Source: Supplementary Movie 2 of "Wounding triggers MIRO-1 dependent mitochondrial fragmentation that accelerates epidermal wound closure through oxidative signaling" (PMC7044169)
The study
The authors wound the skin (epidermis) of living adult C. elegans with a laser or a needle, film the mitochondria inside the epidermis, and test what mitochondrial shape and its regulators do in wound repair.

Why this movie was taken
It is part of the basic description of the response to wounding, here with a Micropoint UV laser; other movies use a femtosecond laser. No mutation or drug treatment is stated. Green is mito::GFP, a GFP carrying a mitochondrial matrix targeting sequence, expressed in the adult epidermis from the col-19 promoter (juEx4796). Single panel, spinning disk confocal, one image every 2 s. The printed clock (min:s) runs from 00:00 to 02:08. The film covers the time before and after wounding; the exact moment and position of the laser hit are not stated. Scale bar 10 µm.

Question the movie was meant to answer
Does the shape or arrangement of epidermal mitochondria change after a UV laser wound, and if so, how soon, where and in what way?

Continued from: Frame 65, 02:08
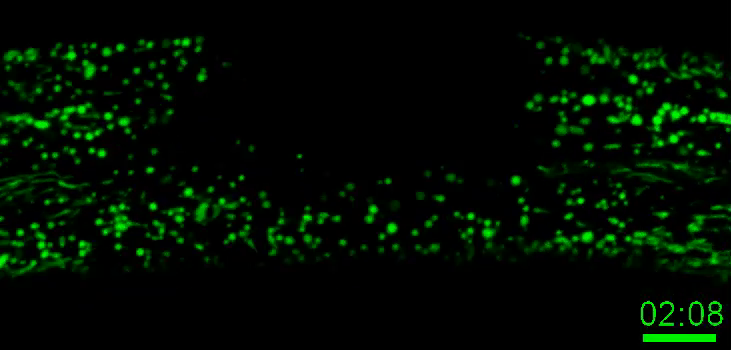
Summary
Hyp7, the syncytial epidermis, shares one thin cytoplasm, so a puncture can affect mitochondria far from the damage. Before the hit (00:00-00:08) matrix GFP shows a stable network of tubules, many aligned with the body axis. Between 00:08 and 00:10 the signal vanishes across roughly 40 µm at one flank, from destruction, bleaching or displacement. Mitochondria bead and round at the margin and also in a patch 20-30 µm away, while many tubules between stay long. By 00:16 the margin and surviving strip are mostly fragmented. Around 00:22 tubules that had held out break, and by about 00:50 most affected mitochondria are spheres or short pieces, often still in line with their former tubules. Meanwhile a mid-body band on one side, probably the lateral epidermis, slides about 6 µm away from the wound (00:12-00:34) past nearly still flanks. Little changes afterwards except slow compaction, late pinching and one apparent local joining near 01:22. From 01:30 brief bends, first on one side of the wound and then the other, probably muscle twitches, move the tissue without scattering the fragments. At 02:08 I see no network recovery, recruitment or refilling. Ca2+ or osmotic stress could drive the breakup, but neither was measured.

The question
Yes: epidermal mitochondria change from branched tubules to separate beads and spheres. The change starts within about 2 s of the hit (00:08 to 00:10), at the wound margin and, on one side, already 20-30 µm beyond it. More tubules follow over the next 10-40 s, and breakup is largely complete by 00:50. It is patchy rather than a clean front: fine axial tubules persist among spheres at 01:22, 01:48 and 02:08. Fragments keep their order, but arrangement does change where the mid-body band slides away from the wound. The movie answers clearly that shape changes and how soon, but only partly where, since the hit site is unmarked, focus varies and this is one animal. It does not show mechanism or function.

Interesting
1. Fine axial tubules stay long beside spheres (01:22-02:08). They run near the midline of the visible body and may lie in a different compartment, such as the seam syncytium. Better anchoring is unlikely, because on one side they lie in the band that slid. I am confident of the contrast, not the cause. Test with seam and hyp7 membrane markers and z-stacks.

2. Tubules become rows of beads within seconds, and some pieces then round slowly. This could be swelling-driven pearling rather than completed fission. DRP-1 is probably not needed: other work found that wound-induced fragmentation in this tissue requires MIRO-1 and cytosolic Ca2+ but not DRP-1 (PMC7855202), and a companion film of the same study shows drp-1 mutants fragmenting too. Confidence in pearling is moderate, because matrix GFP cannot show outer-membrane separation. Test with an outer-membrane marker, matrix photoactivation and changed osmolarity, with simultaneous Ca2+ imaging to see whether Ca2+ rises before the early distant patch breaks.

3. A mid-body band shears about 6 µm away from the wound while the flanks stay put (00:12-00:34), yet fragments keep their order then and through later bends. The lateral epidermis lacks the hemidesmosomes that tie dorsal and ventral skin to muscle and cuticle (PMC10010689), which could let it slide. I am confident of the movement, not of the force or whether cytoplasm or whole tissue moves. Test with cuticle, seam and plasma-membrane markers beside the mitochondria, and muscle Ca2+ imaging to check the twitches.

